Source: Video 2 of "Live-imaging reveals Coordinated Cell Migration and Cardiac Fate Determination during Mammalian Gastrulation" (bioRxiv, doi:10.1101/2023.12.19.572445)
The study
The authors culture mouse embryos under a light-sheet microscope from gastrulation to heart tube stages, follow single mesodermal cells and their descendants by hand, and ask how cell movements relate to the tissue each cell finally joins.

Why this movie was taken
It is one of two example movies of the long-term imaging and cell tracking. The embryos carry T-nEGFP-CreERT2, R26-tdTomato and cTnnT-2a-eGFP. A low tamoxifen dose (0.02 mg/g), given to the mother before dissection, permanently labels some cells that express T/Bra, and their progeny, with tdTomato. eGFP reports cardiac troponin T, a marker of heart muscle cells; the T allele also carries a nuclear GFP. The colours are not explained: orange is probably tdTomato and blue probably the GFP channel, which may include background fluorescence. Embryos were dissected around E6.5 and imaged every 2 min at 37°C. The printed clock, read as hours:minutes, runs from 00:08 to 40:48. No scale bar is visible in the two frames checked. The exact tamoxifen time and the viewing angle are not given for this file.

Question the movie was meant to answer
Where do labelled mesodermal cells and their descendants go between gastrulation and the heart tube stage, and when and where does the heart muscle reporter appear?

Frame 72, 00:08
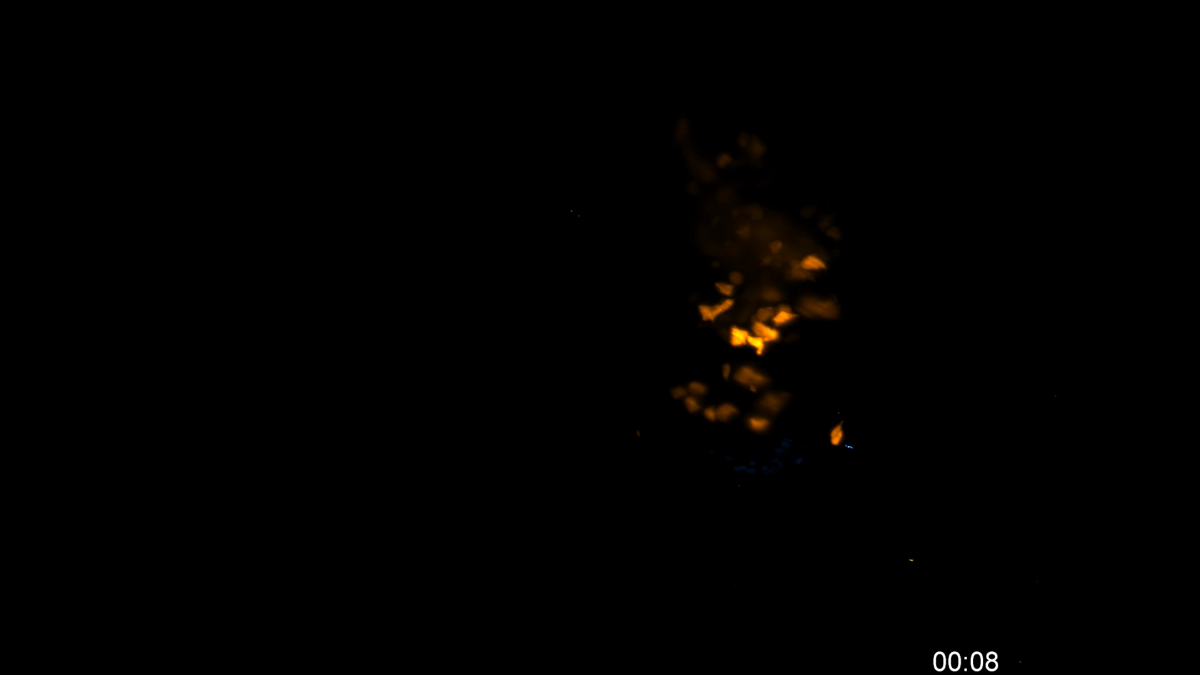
The mouse embryo is entering gastrulation, when epiblast cells at the primitive streak switch on T/Bra, lose their epithelial attachments and migrate as mesoderm between epiblast and endoderm. In other studies, mesoderm leaving the streak early supplies extraembryonic tissues and the first heart progenitors, which travel anteriorly, form the cardiac crescent and then fold into the heart tube. Here, tamoxifen lets CreERT2 in T-expressing cells recombine the tdTomato reporter permanently, so descendants stay labelled even after T is switched off. The low dose marks few cells, making it possible to follow each family and ask whether its route relates to its final tissue.

At the start, roughly two to three dozen tdTomato cells or small clumps are scattered through an otherwise dark embryo. Several of the brightest are angular or drawn out into short extensions, as expected of motile mesenchyme, though one frame cannot show migration. The fainter, blurred ones probably lie deeper or out of focus. A faint patch of small GFP-channel spots lies at one end of the labelled group, probably the distal tip; these could be T-nEGFP nuclei or background fluorescence. No bright, coherent heart-muscle domain is visible, consistent with a stage before cardiac differentiation.

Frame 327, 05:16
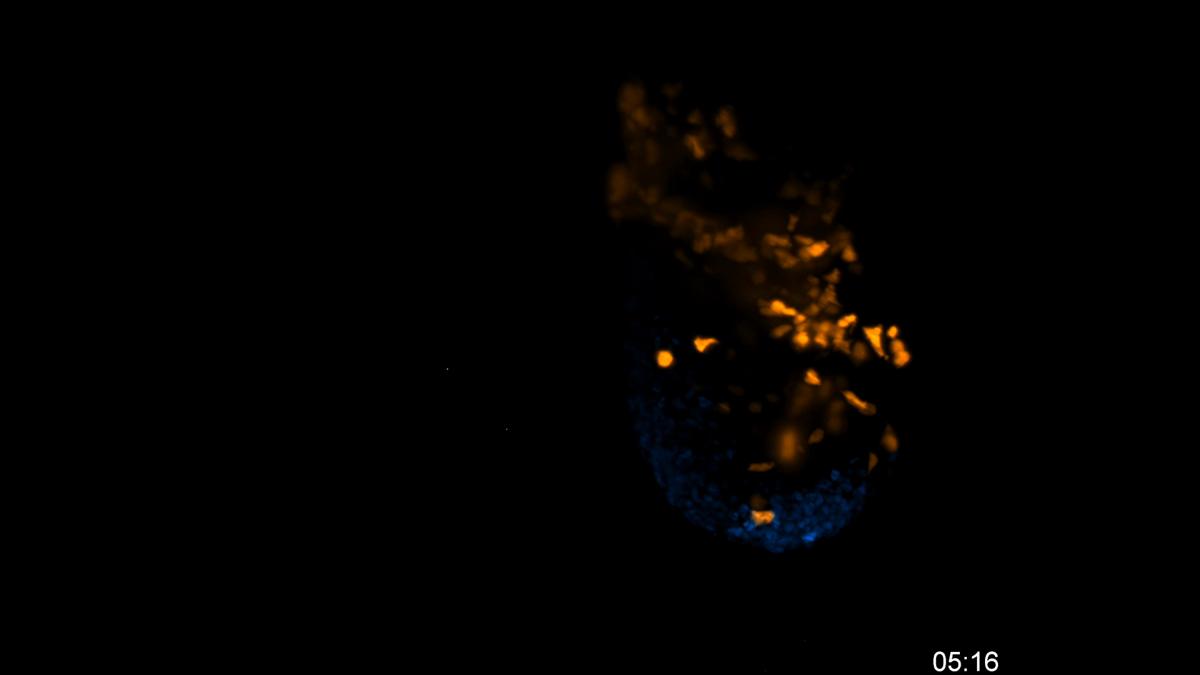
The labelled mesoderm is dispersing as the embryo grows. Beside the bright central cluster, three touching tdTomato cells part within the first 40 minutes; two then move away from the cluster as individuals, switching between angular and compact shapes, while the third stays nearer to it. One of the two is now round, either paused in crawling or nearing division. On the opposite flank, cells extend from the cluster as a loose chain and approach a labelled pair, probably daughters of the isolated cell seen at the start, which is already two-lobed by about 00:15. This fits mesenchymal migration, although growth and turning of the embryo also shift positions.

Labelled cells are now much more numerous. Division probably contributes, but so could tdTomato accumulating in newly recombined cells (at a higher dose, tamoxifen stays active for at least a day, PMC8158918), or cells coming into view. The faint proximal band is probably extraembryonic mesoderm.

The GFP-channel spots, once a small distal patch, now form a cup lining the distal half and climbing one flank. They are roughly nucleus-sized, so T-nEGFP is plausible, but endoderm autofluorescence remains possible. Such a broad, early pattern does not suggest heart muscle.

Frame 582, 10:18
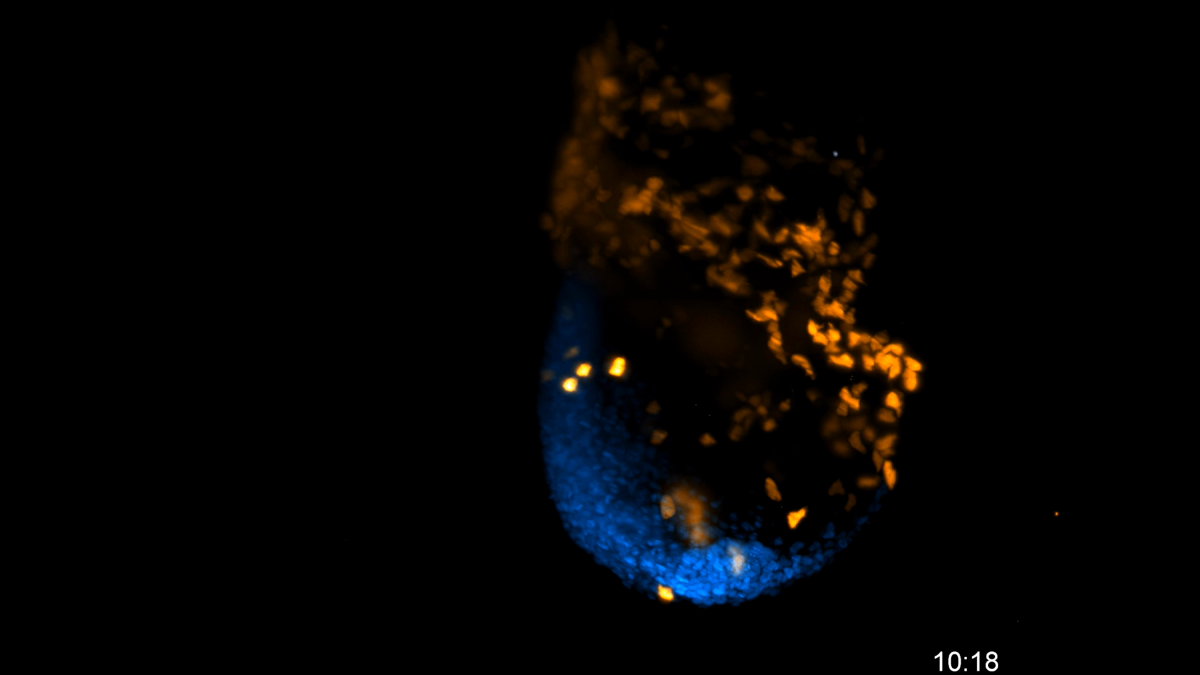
The primitive streak is probably becoming visible. The GFP-channel nuclei brighten into a one-sided band ending at the extraembryonic border, with a dense oval patch distally. T-nEGFP in the streak and early node would give this pattern, which makes my earlier alternative of endoderm autofluorescence less likely. The banded flank would then be posterior, and no heart-muscle domain is apparent.

The rounded cell did divide, but only after stretching out again by 05:54 and rounding a second time at about 06:13; it is two cells by 06:32, and its neighbour divides by 06:52, making four. Rounding alone is therefore a poor sign of mitosis in these cells. One pair separates slightly while the other stays together, and all remain compact. The distal cell also becomes two, probably by division. One likely daughter turns angular and leaves the GFP domain toward the presumed anterior flank, while the other stays near the distal tip, so sisters can part within hours.

On that anterior flank, the sparse chain has become a broader population spreading distally, probably mesodermal wings expanding by migration and division. Proximally, extraembryonic cells spread into a loose mesh, and the denser mass above the streak may be early allantois.

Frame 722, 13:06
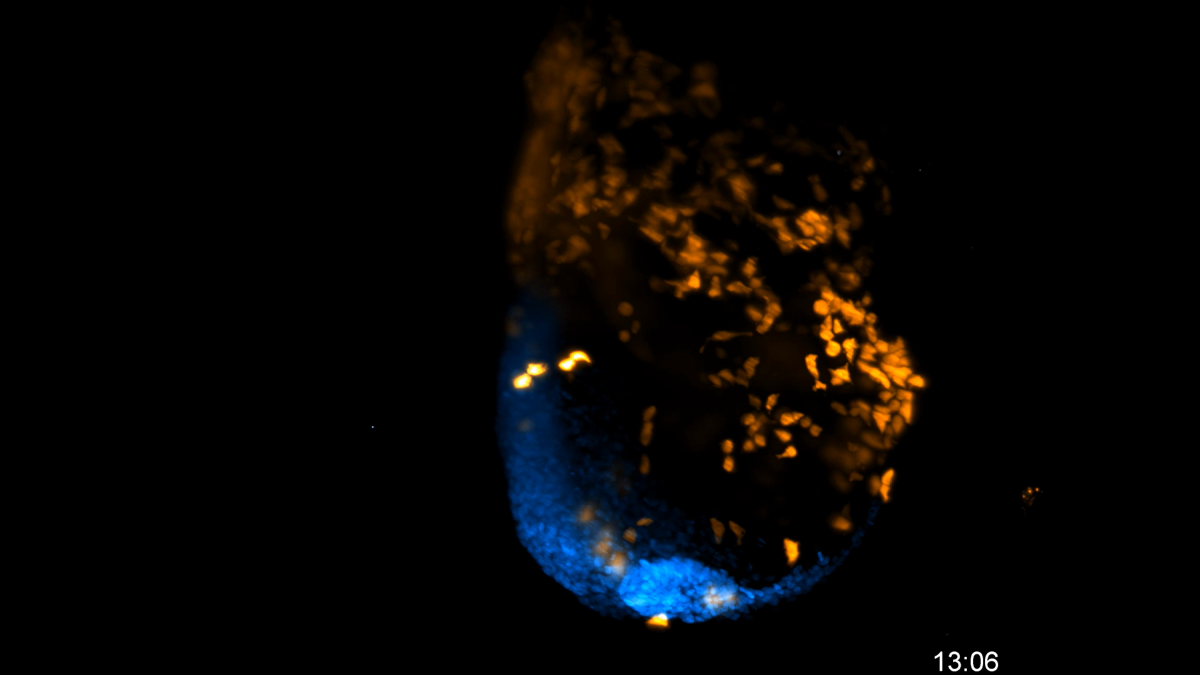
The embryo is organising its midline. The T-nEGFP domain at the distal tip condenses into a sharper, brighter oval, probably the node, and a thin file of nuclei runs from it along the anterior flank. In other studies T-positive node derivatives form the notochordal plate and head process, so this file is probably axial mesendoderm. A labelled cell inside the oval becomes two or three spots and ends at its anterior edge, perhaps dividing and entering the midline, although slight embryo turning could contribute.

The four posterior tdTomato cells stay near the proximal streak. From about 11:44 they lengthen and become more angular, suggesting renewed protrusive activity, yet each pair stays together.

In the lateral wing, a small group becomes larger and clearer; one rounded cell gives way to an adjacent pair by 13:06, probably a division. Anterior mesoderm remains crowded near the extraembryonic border, where the cardiac crescent could later form, but no heart-muscle GFP domain is visible.

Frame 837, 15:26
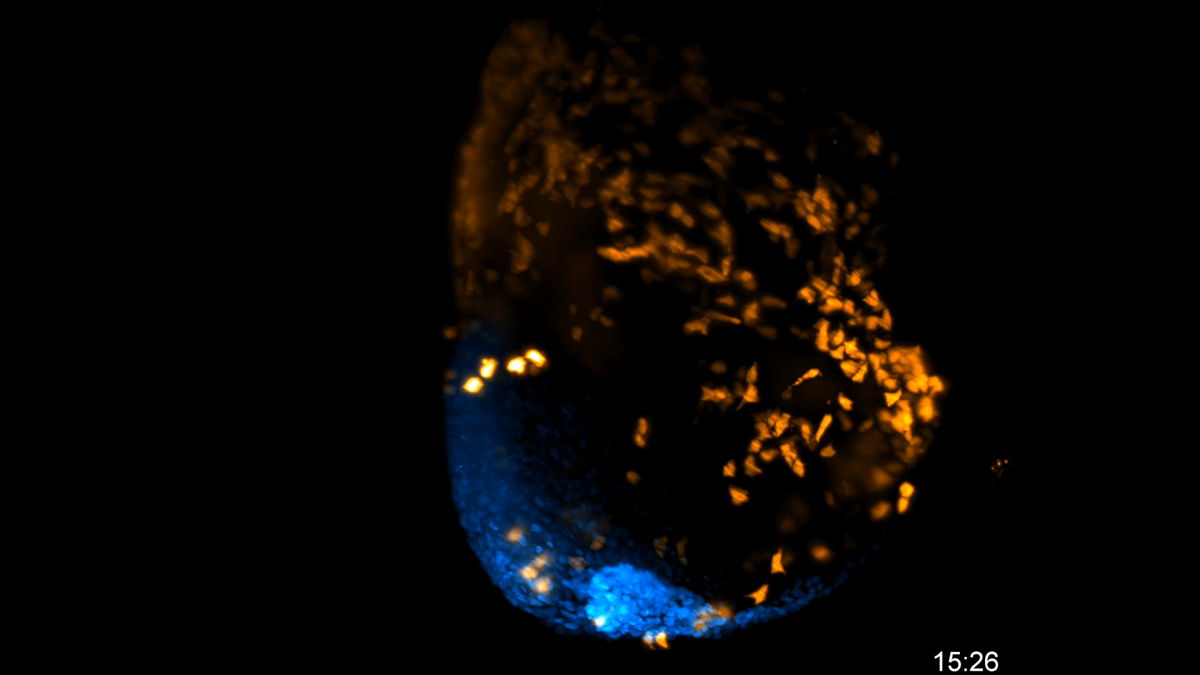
The embryo is now feeding cells from the node into the anterior midline. The labelled cells at the node's front edge shift beyond the bright T-nEGFP mass into the narrow file and lengthen along it, strengthening the axial mesendoderm reading, while the node itself becomes shorter and more compact. A slight turn of the embryo could add to that shape change.

Nearby, one angular mesodermal cell shows division and dispersal together: it compacts by 14:14, is two rounded cells at 14:42, and by 15:26 the daughters are pointed and separated. Mesenchymal cells typically round up to divide, then regain protrusions. The single cell beneath the node also becomes a pair, probably by division.

The four posterior cells shorten again and stay by the proximal streak, so their earlier lengthening did not start a departure. The lateral wing fills with more angular cells, and the anterior mesoderm crowds into a bulge at its border, still without a heart-muscle GFP domain.

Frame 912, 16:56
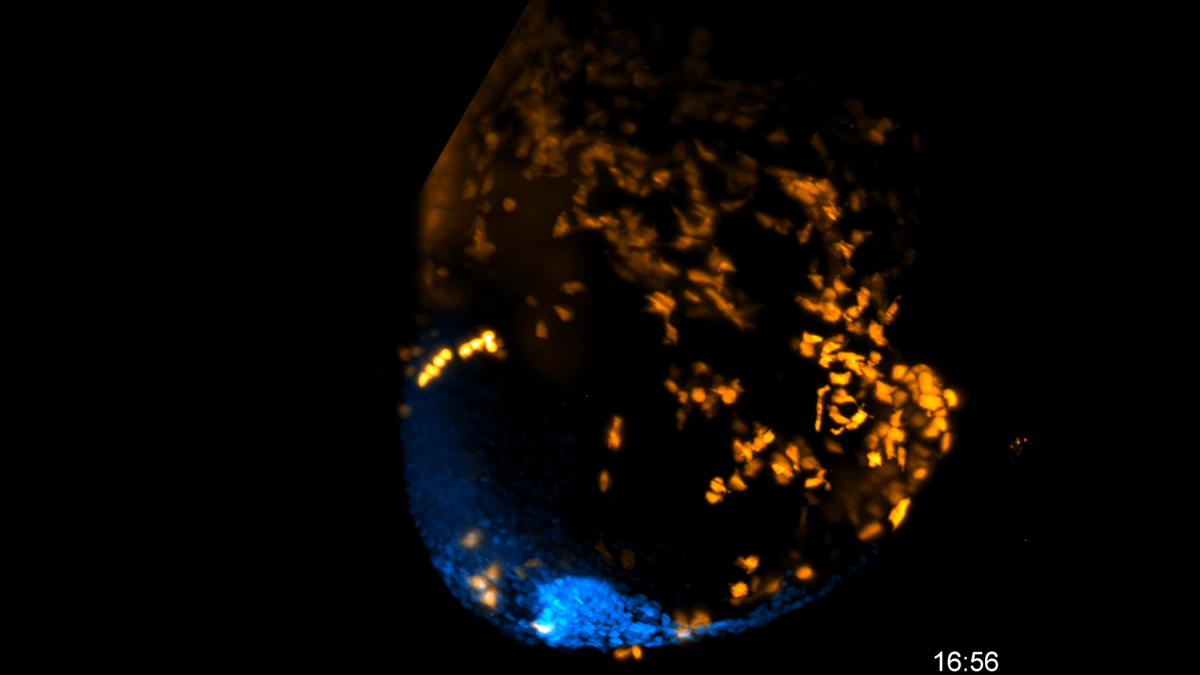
The labelled posterior group goes through another round of division. One cell in each pair is round at 16:04 and has become two by 16:14, and a third follows by 16:52, giving about seven closely packed cells in two short rows. Their mothers divided between about 06:25 and 06:50, so the cycle lasts roughly nine to ten and a half hours, and the two founder families are still fairly synchronous. Unlike the anterior sisters that separated soon after division, this group still stays together near the proximal streak.

The streak itself is losing T signal: T-nEGFP along the posterior flank drops by about a quarter, while the node stays bright. Streak cells switching T off would do this, though a flank moving deeper would also dim.

The anterior mesoderm is rearranging locally. From about 16:08, cells beside the border bulge line up around a small, unlabelled round space, and by 16:56 they form a nearly closed ring. More proximally, neighbouring cells join into thicker cords. Early vessel assembly or cells lining a forming cavity could explain both; tdTomato alone cannot tell which.

The T-nEGFP midline file still runs forward from the node. No heart-muscle GFP domain has appeared.

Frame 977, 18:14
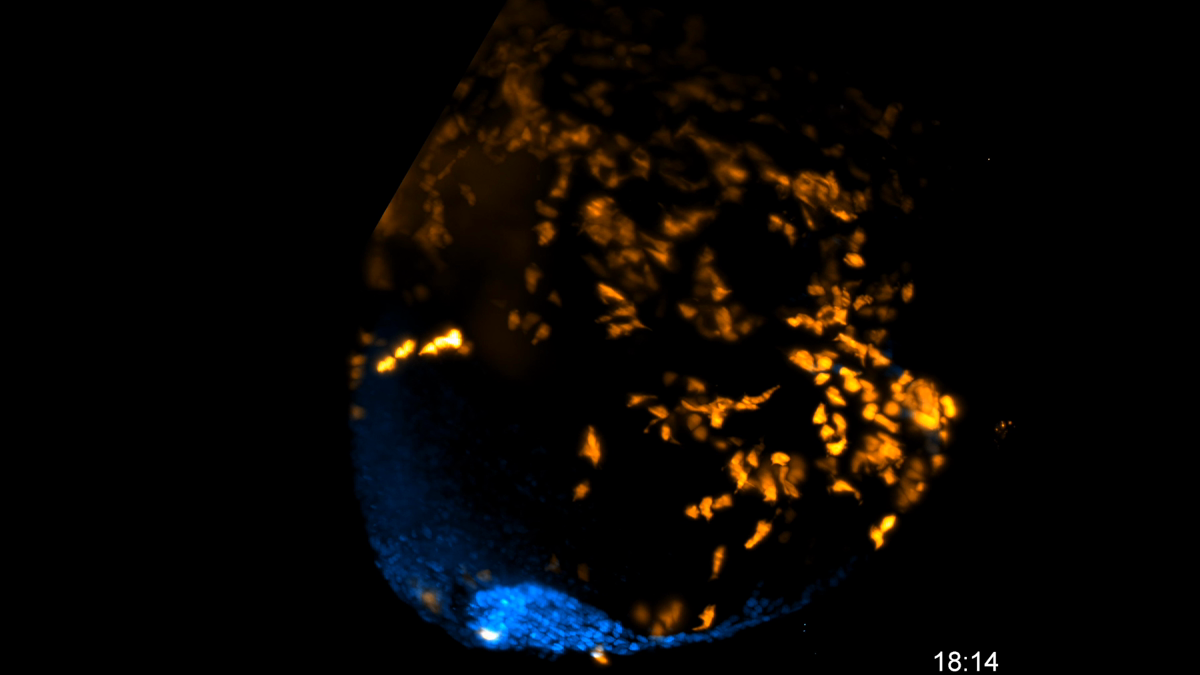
The lateral mesoderm is regaining a strongly motile form. In the wing, a loose cluster of compact cells spreads into a band of spindle-shaped cells with thin processes by 17:36, roughly parallel to the extraembryonic border. Below it, one cell stretches a long, thin process distally around 17:36 to 17:44, then shortens and sits apart from its group by 18:14. Such extension and shortening is typical of mesenchymal crawling. Two rounded cells near the midline also become elongated.

The ring beside the anterior bulge opens from about 17:15 and its cells close up, leaving a C-shaped cluster around a much smaller gap by 18:14. This weakens my idea of a forming vessel or cavity lining, because the cells are packing together rather than holding a space open, although tilt could hide part of a ring.

The posterior group stays together while T-nEGFP along the streak keeps fading. The node stretches along the midline; labelled cells behind it vanish between 17:20 and 17:26, too abruptly for migration, so the imaged depth probably shifted. From about 17:35 a few faint, cell-sized GFP-channel patches appear beside the anterior bulge. They could be the first cells to express cTnnT, but are still too weak to call heart muscle.

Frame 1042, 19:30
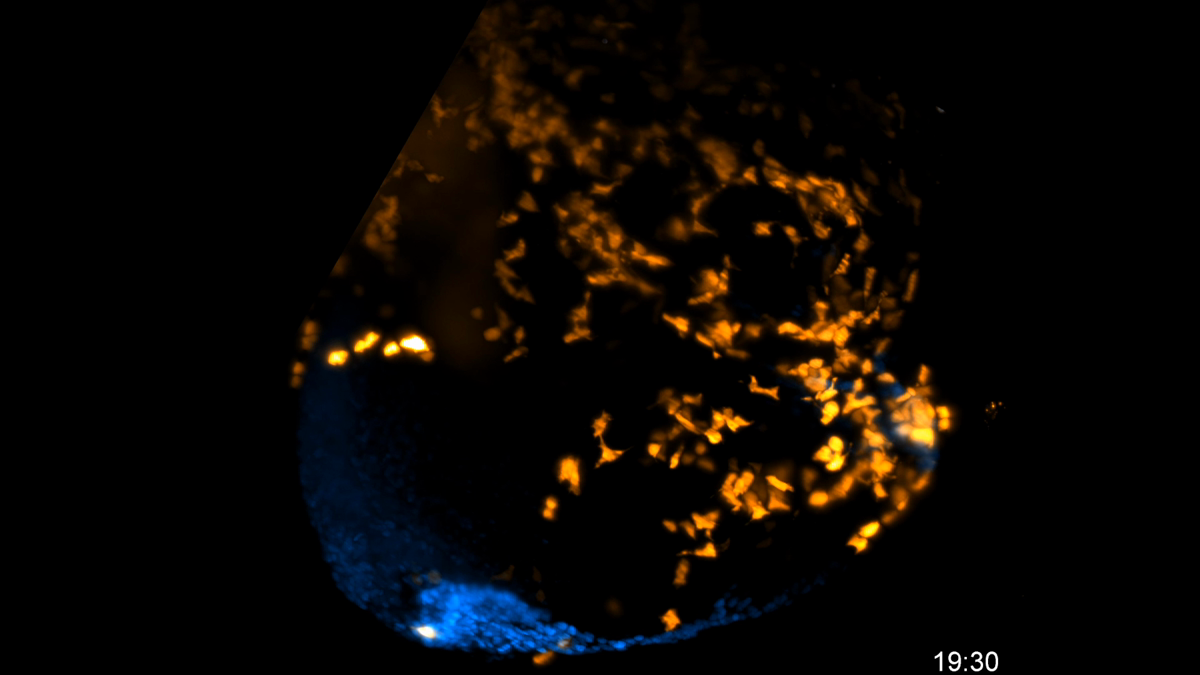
The embryo is probably starting cardiac differentiation. The GFP-channel patches beside the anterior bulge brighten and cover roughly four times the area they did at 18:14; by 19:30 they border the bulge on both sides, with a weaker strand among the labelled cells next to it. The patches are cell-sized and lie apart from the T-nEGFP midline, where a forming cardiac crescent would be expected. Early cTnnT reporter expression, beginning in scattered cells and often in cells without tdTomato, is plausible, but autofluorescent endoderm at the border remains possible; continued spreading through mesoderm would favour heart muscle.

The cells of the former ring close into a compact clump by about 19:00, leaving no space inside, so the ring was probably a passing arrangement of packing cells.

In the wing, two cells leave the loose cluster on its posterior side and approach an isolated labelled pair. They meet through a thin process by 19:30, showing that cells can migrate singly and still make contacts. The smaller cell of that pair rounds by 19:20 and becomes two by 19:30, evidently by division.

The posterior group loosens into four separated spots or small clumps as the flank expands outward, probably spread more by tissue growth than by active departure.

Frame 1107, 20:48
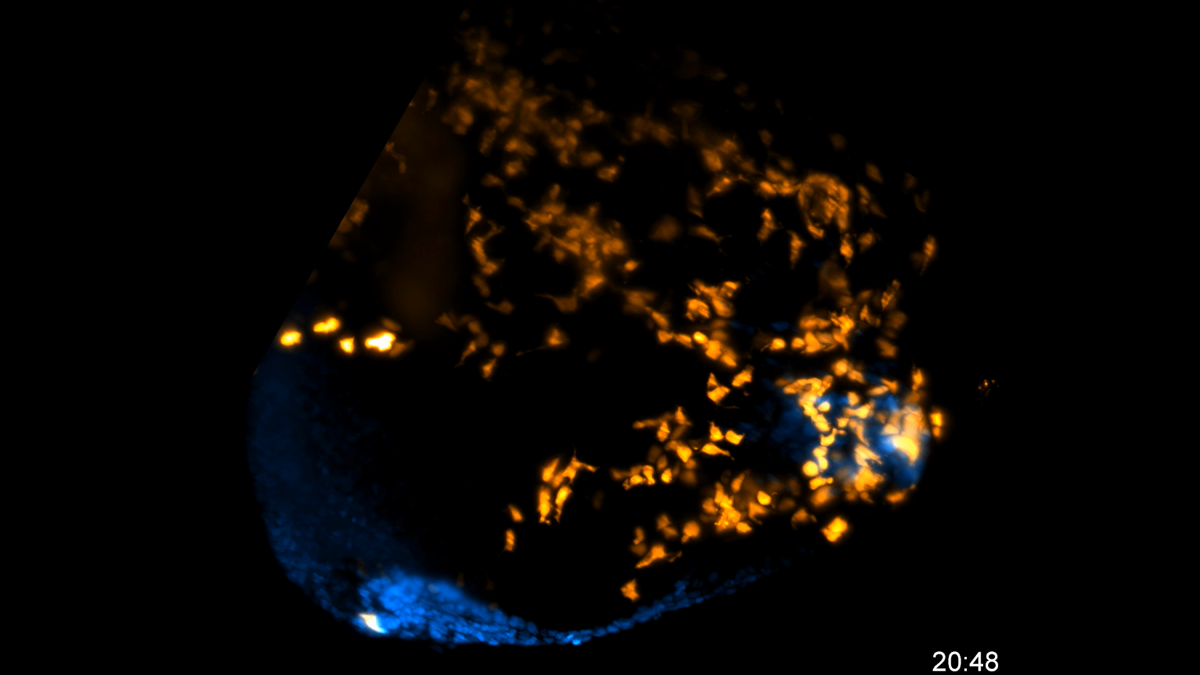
The GFP-channel domain around the anterior bulge is spreading as well as brightening, its area more than doubling since 19:30, which makes early cTnnT expression in a forming cardiac crescent more plausible. By 20:48 patches extend posteriorly from the bulge, behind and between the tdTomato mesodermal cells, including those of the former ring, which have strung out into a column along the domain's posterior side. The domain still lies apart from the T-nEGFP midline. I cannot yet place it inside the labelled cells: overlying endoderm could autofluoresce, and the bulge shifts inward from the embryo's edge, so slight turning may also expose more of the region.

In the posterior part of the wing, migration and division build a new local group. The two arriving cells join the isolated pair's larger member, which by 19:50 resolves into two overlapping cells; the lower one rounds brightly at 20:00 and is two-lobed by 20:14, probably dividing. The neighbours then lengthen side by side, with thin processes still reaching outward.

Proximally, probably extraembryonic cells close into a round whorl from about 20:00, possibly around a small cavity or vessel. The posterior group remains four clumps, without active departure.

